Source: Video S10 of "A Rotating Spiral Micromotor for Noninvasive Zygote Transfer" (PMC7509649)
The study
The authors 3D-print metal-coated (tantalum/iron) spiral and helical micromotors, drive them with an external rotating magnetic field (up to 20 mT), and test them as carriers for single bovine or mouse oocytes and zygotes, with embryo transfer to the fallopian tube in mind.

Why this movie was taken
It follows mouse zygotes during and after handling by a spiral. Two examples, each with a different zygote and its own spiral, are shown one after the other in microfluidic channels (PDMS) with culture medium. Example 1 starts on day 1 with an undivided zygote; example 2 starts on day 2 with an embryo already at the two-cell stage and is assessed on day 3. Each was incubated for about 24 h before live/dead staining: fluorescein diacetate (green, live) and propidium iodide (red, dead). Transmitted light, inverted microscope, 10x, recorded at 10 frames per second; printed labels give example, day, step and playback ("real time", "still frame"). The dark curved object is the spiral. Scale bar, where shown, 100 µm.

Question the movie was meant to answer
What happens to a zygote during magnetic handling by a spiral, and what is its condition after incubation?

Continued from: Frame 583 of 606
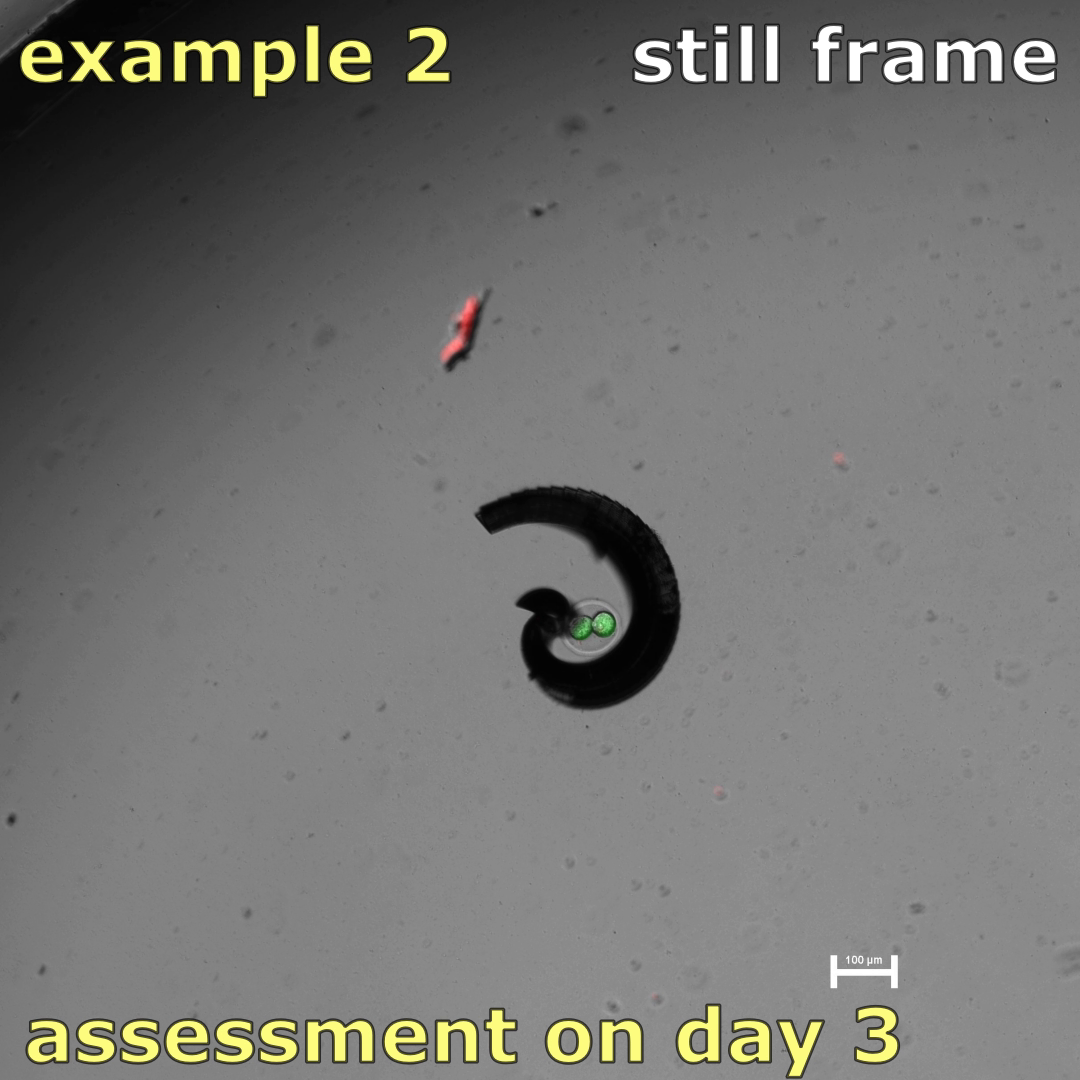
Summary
A mouse zygote cannot move itself, so the rotating spiral replaces oviduct transport while the zona pellucida takes contact loads and holds the blastomeres together. In example 1, an undivided zygote rolls round the spiral (0–1 s of movie time), enters the lumen by about 6 s, and stays round and granular as it travels. On day 2 (11–25 s), an embryo in the coil retains fluorescein in one large and one smaller lobe. It slides outward when the spiral turns with its free end trailing, and is swept back in after rotation reverses (about 15 s). In transmitted light (25–28 s), the coil holds a two-cell embryo with similar blastomeres.

In example 2, a two-cell embryo is captured from about 28 s and transported from about 35 s, at 2x playback. The coil hides it during steep tumbling, but it reappears paired at about 41 s, 46 s, 48 s and 55 s. The pocket by the inner tip probably retains it, with some rolling. On day 3 (58 s), two visible blastomeres retain fluorescein inside a round zona, but they are smaller than before.

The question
The movie answers partly. During handling, the zygote or embryo is passively captured and carried, without lasting deformation or rupture wherever it is visible (frames 13–99, 299–347, 413–479, 545–579). Example 2's cells keep their size, about 45 µm, through transport. After incubation, the stained embryos are alive by the fluorescein criterion (113–249 and 583). The propidium iodide result is clear only for example 2, where neither nucleus is filled but a fragment, and faintly a small dot over one cell, are stained.

Example 1 reached two cells, if the captive embryo in transmitted light is the one captured, but continued normal development is not shown. There are only two specimens, no known unhandled controls, cuts that interrupt tracking, and stretches where the coil hides the embryo. Survival is therefore supported, but harmlessness is not.

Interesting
1. Example 2's visible blastomeres fall from about 45 µm at the end of transport to 36–38 µm on day 3, roughly half the volume, while the zona keeps its size. Either they lost water during incubation or staining, or the embryo has divided to four cells and two are hidden behind the others. I am confident of the sizes, not of the cause. A focus series with a DNA dye, and medium osmolality before and after incubation, would decide.

2. Example 1's two day-2 clips do not match. The stained captive is uneven and the free embryo even; in transmitted light the captive is even and the free one uneven, with a small fragment. The embryos may have changed places, so the uneven cleavage may not belong to the handled zygote. My confidence is moderate. Tracking marked embryos through staining would test it.

3. The sense of rotation seems to gate capture: the embryo moved outward with the free end trailing and inward with it leading. This is one reversal in one embryo. Repeating it at matched speeds, with tracer beads, would separate wall contact from dragged fluid.

